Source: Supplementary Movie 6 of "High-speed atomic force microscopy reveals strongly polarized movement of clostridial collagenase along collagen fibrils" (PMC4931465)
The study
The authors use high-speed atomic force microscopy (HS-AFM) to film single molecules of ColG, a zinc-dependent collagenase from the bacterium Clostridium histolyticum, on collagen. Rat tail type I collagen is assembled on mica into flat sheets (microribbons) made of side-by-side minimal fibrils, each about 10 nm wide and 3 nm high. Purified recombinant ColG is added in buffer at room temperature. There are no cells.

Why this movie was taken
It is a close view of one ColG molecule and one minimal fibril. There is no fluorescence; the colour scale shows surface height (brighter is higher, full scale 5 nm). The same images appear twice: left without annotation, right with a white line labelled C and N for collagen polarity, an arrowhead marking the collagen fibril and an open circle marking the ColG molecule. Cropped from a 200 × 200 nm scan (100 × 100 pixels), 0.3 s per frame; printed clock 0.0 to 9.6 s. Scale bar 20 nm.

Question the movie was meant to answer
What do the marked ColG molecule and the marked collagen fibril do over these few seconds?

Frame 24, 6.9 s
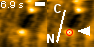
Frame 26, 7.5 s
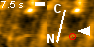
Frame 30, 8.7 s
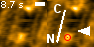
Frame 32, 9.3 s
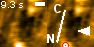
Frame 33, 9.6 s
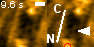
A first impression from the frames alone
Possible late mode change: larger advances leave a shallower, patchy, lagging track. Seen: before 5 s ColG moves in pauses and roughly 7 nm advances with a deep pit close behind. After 7.2 s it is next tall about 19 nm ahead at 8.1 s, then jumps at least 14 nm at 9.3 s. The collagen it passed stays near sheet height or only partly low, and the edge lags. Inference: translocation and collagen removal may be separable, with ColG skipping, hopping or cutting only some chains and the loosened material leaving later. If so, a lost track right behind the enzyme is not needed for every N-ward move, which a simple burnt-bridge picture does not predict.

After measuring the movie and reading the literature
Late enzyme jump is probably a broken track
In this one movie, the apparent late switch to longer jumps over less-eroded collagen spans two frames in which no enzyme is visible, just where the authors' own trace of that molecule stops, so it cannot be taken as a new way of moving; whether a second enzyme landed or the first came back is unknown.

What could not be tested comes first: AFM cannot say whether the enzyme before and after 7.5-7.8 s is the same molecule, and depth was not plotted against speed for many tracks. Everything below concerns one track in one groove.

ColG is a collagenase that moves mostly toward the collagen N terminus. The first reader saw a late change: after 7.2 s it seemed to leap ahead and leave a shallower groove, as if movement and removal had separated.

Part of this is seen. A tall spot stands 18.4 nm N-ward at 8.1 s, and collagen there stays higher than in the early pit. But the leap is not one observed movement. In 2 of 33 frames, 7.5 and 7.8 s, the authors' circle sits on bare sheet, 296 and 309 against at least 402 in all 31 others, with no blob along the fibril. The spot then falls back 7.7 nm; the last step is 12 nm at the scan edge, and an early step was 11 nm. Zinc-depleted ColG wanders by more than this without net direction.

Movie 6 is a crop of Movie 3 frames 52-84. There the trace of this molecule ends at 7.2 s, and the Fig. 4d curve has no late jump. Fig. 5d leaves out the blank frames. It is the only two-frame blank between long occupied runs in 201 frames.

Several results speak against a second enzyme. A chance landing within two frames has a probability of only about 0.22-0.27, and a one-frame blank occurs inside a trace the authors kept. I therefore put different and same molecule at 0.5 each. Either way, a continuous new mode is not shown.

The depth contrast is not a fair comparison either, because the groove was already lower toward the C side before the run. Against my reading, some late thinning is new: s 34-50 fell from 136 to 108 relative to frames 40-51, though not relative to frames 1-20. That place did not deepen over the next 4.5 s. Display rescaling is excluded; clipping is not.

Loose timing between engagement and thinning is stated in the paper. MMPs diffuse on collagen even when inactive, so movement without visible loss is not surprising.

I also asked whether the pit refills when the enzyme leaves. It did after this run, but neither of two usable later episodes repeated it.

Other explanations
1. One molecule that stays on the fibril and switches to skipping or partial cutting (first reader). For: same line, real but shallow new thinning, short blanks can occur within accepted traces (frame 189). Against: unseen for two frames, authors' trace ends, retreat at 8.4 s, equal early step. Likelihood 0.2.
2. Same molecule detaches, then rebinds. For: the short gap and low chance-landing estimate (0.22-0.27). Against: nothing identifies it. Likelihood 0.3. (Rivals 1 and 2 together make the 0.5 for 'same molecule'.)
3. Display scaling or levelling. Percentiles are steady, but black clipping hides true pit depth, so early-late depth ratios are unknown. As main cause 0.1.
4. Drift. Estimates scatter by about -5 to +5 nm along the fibril and are noisiest late, so single steps, including the 7.7 nm retreat, carry several nm of error; drift cannot give 18 nm or a missing spot. As main cause under 0.05.
5. Delayed removal after the enzyme leaves. Tested for one place: s 34-50 reads 107 (frames 85-92) and 117 (93-99), no deepening over 4.5 s. Not supported here, n = 1.

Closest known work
PMC4931465 (opened; source and nearest): same molecule; delay and loose timing between engagement and thinning already stated; no mode change. Left as new: only that the Movie 6 track and the Movie 3 trace disagree after 7.2 s, which is an annotation matter.
PMC13284217 (opened passages): ColH cryo-EM; N-ward processive cleavage, plus possible 1D diffusion along collagen. No fibril imaging.
PMC3164694 (opened passages): MMPs, including inactive MT1-MMP, diffuse on collagen and cleavage only biases them. Different enzyme; shows that movement without cutting is known.
PMC6145945 (opened passages): chitinase burnt-bridge ratchet with backward steps.
PMC8390518 (opened passages): TrCel7A alternates static and processive states with occasional rapid jumps; no track depth.
Seven searches found no paper on a late skipping mode of ColG.

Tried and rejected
Matching Movie 6 to Movies 4 and 5: best correlation below 0.68. Automatic circle extraction in Movie 3 confuses trace knots with circles, so its check of blank circles in other traces (23 detections, 5 low) is unreliable; the corridor-gap test in a check replaces it. The earlier idea that the green molecule of frames 112-123 is a second case of movement without a pit is dropped: enzyme spots contaminate those windows, and frames 125-126 read 34 and 31, lower than most before. Reversible pit failed to repeat. Phase-correlation drift too noisy to correct steps. Kymograph beyond s = 58 nm is outside the scan.

